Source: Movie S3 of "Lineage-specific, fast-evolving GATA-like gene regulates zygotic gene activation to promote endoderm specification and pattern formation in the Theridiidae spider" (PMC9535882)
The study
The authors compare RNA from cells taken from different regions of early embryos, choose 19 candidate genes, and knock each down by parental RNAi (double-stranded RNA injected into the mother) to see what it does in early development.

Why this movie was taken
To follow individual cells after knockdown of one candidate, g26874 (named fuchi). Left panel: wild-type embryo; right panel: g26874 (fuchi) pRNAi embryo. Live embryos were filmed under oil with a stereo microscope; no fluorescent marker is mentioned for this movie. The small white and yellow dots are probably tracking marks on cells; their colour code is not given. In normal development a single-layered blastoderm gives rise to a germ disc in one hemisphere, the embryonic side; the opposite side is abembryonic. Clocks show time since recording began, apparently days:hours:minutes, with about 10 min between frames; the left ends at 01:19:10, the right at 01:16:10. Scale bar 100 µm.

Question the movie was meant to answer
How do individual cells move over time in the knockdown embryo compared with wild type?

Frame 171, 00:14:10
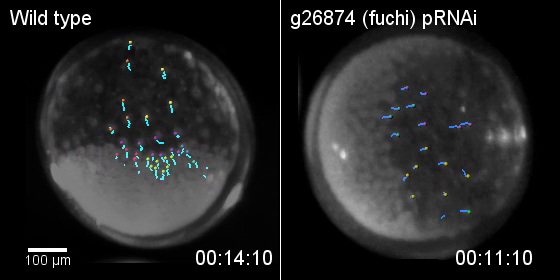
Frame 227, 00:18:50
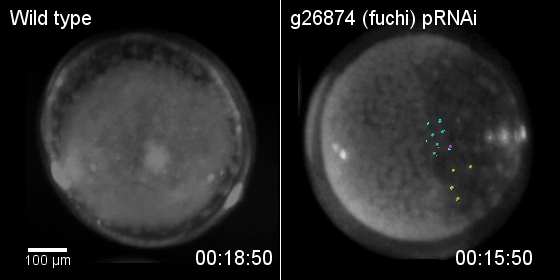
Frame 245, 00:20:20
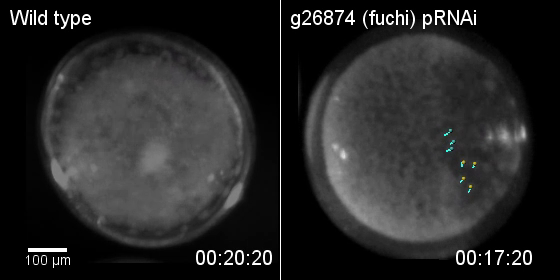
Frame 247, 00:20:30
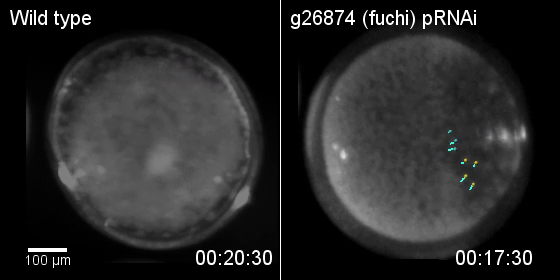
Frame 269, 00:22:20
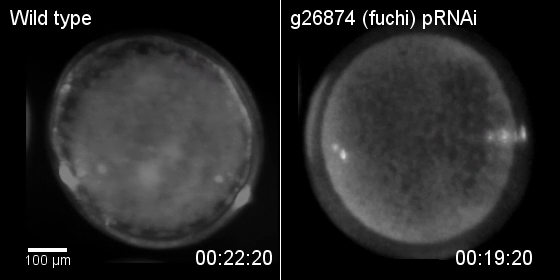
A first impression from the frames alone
Late thickening arises near the formerly sparse (abembryonic) side, not where the disc first condensed. Seen: the pale, packed domain begins on one flank (frames 145-223). The rounded, sparse cells pass out of sight at the opposite flank by about frame 323. The ragged pale structure and the final bright bulge then appear at that same opposite flank (frames 356-519). From the notes, the net shift of the sheet toward that flank is only about 100-150 µm after several reversals. The embryo is about 500 µm across, so moving the first pale flank round would need several hundred micrometres. Inference: the late structure is probably new gathering or closure around the abembryonic pole, which weakens my Note 14 alternative that it is a disc centre coming apart. Depleted embryos may lose the asymmetry that keeps this pole sparse, so packed tissue spreads round and piles up there.

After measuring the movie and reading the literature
Late cell mass opposite the first germ disc
In two of five filmed spider embryos lacking the gene fuchi, a thick mass appeared late on the once sparsely covered side of the egg, but in one sibling it grew from the original side and in two the side could not be settled.

The decisive test, following the cells of the late mass back to their origin, cannot be run on these movies, and one sibling goes against a general rule. The claim kept is therefore narrow: in 2 of 5 filmed fuchi embryos the late mass forms on the formerly sparse side; in 1 of 5 it forms from or beside the original pole; 2 of 5 are undecided.

Normally most blastoderm cells pack into a disc on the embryonic side, leaving large sparse cells opposite. Without fuchi the disc starts, its edge is not held, and cells spread back over the egg, as the paper reports. Fig. 3A marks the rim closing opposite the embryonic pole.

In the main movie the left flank is about three times brighter than the right until frame 230; by frame 420 the order has reversed. A ragged pale patch grows on the right from about frame 340. Did the first flank simply turn round? Under eighteen combinations of embryo geometry and pole position, the disc pole stays left of the midline, and the patch carries back at frame 300 into the sparse-cell zone, 87-135 degrees from the pole. The method does follow a real structure: in the bottom-right sibling of Movie S2 it takes the visible pole cluster to within 2 degrees of the bright mass at frame 421.

That same sibling is the main evidence against the reader. Its late mass is the pole cluster or lies on it, and passes through a ragged phase like the one here. The bottom-left sibling shows the other outcome: a pale spot stays on the disc side while a bulge rises at least 86 degrees away, on surface that carries back to the sparse half. Calling the spot the pole cluster is inference from position. Upper-left ruptures and upper-right is unclear.

A late bulge alone is not a fuchi effect, since gfp embryos form one as well. Markers in Fig. S10B stay at the disc-side pole at late stage 5, and Fig. 6I is still thin opposite it, so axis reversal is not supported.

Best reading for the main embryo, about 65%: the sheet closes over the sparse side and tissue thickens there. A dispersing pole cluster keeps about 25%. Why cells should gather there is untested. Nearest paper is the source itself; what remains new is the late mass and its variable side, from few embryos.

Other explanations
1. The ragged patch is the embryonic-pole (CM) cluster coming apart: about 25%. For: the bottom-right sibling does exactly this, with a similar ragged look. Against: needs a path of 87-135 deg in the main embryo, and the patch lay in the sparse zone at frame 300; deep unseen migration is not excluded.
2. Whole-embryo turning carried the first flank round: about 4%. Against: pole stays left under 18 combinations of settings.
3. Limb brightness, highlights or gain: about 3%. Against: left darkens while right brightens; same-radius ring control.
4. Shape change in a dying embryo: about 3% as sole cause. For: rupture in severe cases. Against: patch is visible by about frame 340 with the embryo unruptured; it may add to the late bulge.

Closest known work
Nearest: PMC9535882 (source; passages and Figs. 3, 6, S2, S10 opened). Same knockdown, reversal, spreading and closure toward the abembryonic side. Left as new: the later thick mass on that side in 2 of 5 embryos, and that its side differs between embryos.
PMC5574703 (passages opened): Pt-Ets4 knockdown, cumulus stays central and disperses; Pt-ptc knockdown opens the disc at its centre. Closest to rival 1; an embryonic-pole event.
PMC4982120 (passages opened): normal disc condensation and flattened extra-embryonic cells; no such phenotype in the passages.
PMC9574639 (passages opened): normal abembryonic cells may be overgrown by the dorsal field; related closure, different tissue.
PMC9411422 (passages opened): model with different mechanics for embryonic and abembryonic cells; no reversal or late mass in the passages.

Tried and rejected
Rejected: one rule for all fuchi embryos (bottom-right contradicts); a late bulge as special to fuchi (wild type and gfp embryos form one too); whole-embryo turning; highlight or gain artefact; splice at frame 269; brightness direction alone in Movie S2, since those embryos turn. A check returned nothing and was repeated as a check. In a check the bottom-left spot peak sat on the search limit in frames 261-301 and 461-511; flow tracking was added to test its continuity, and agrees within about 20 px (frame 301 is the worst compared). The fit explains only part of the motion there (median r2 0.59; 0.77 for bottom-right).

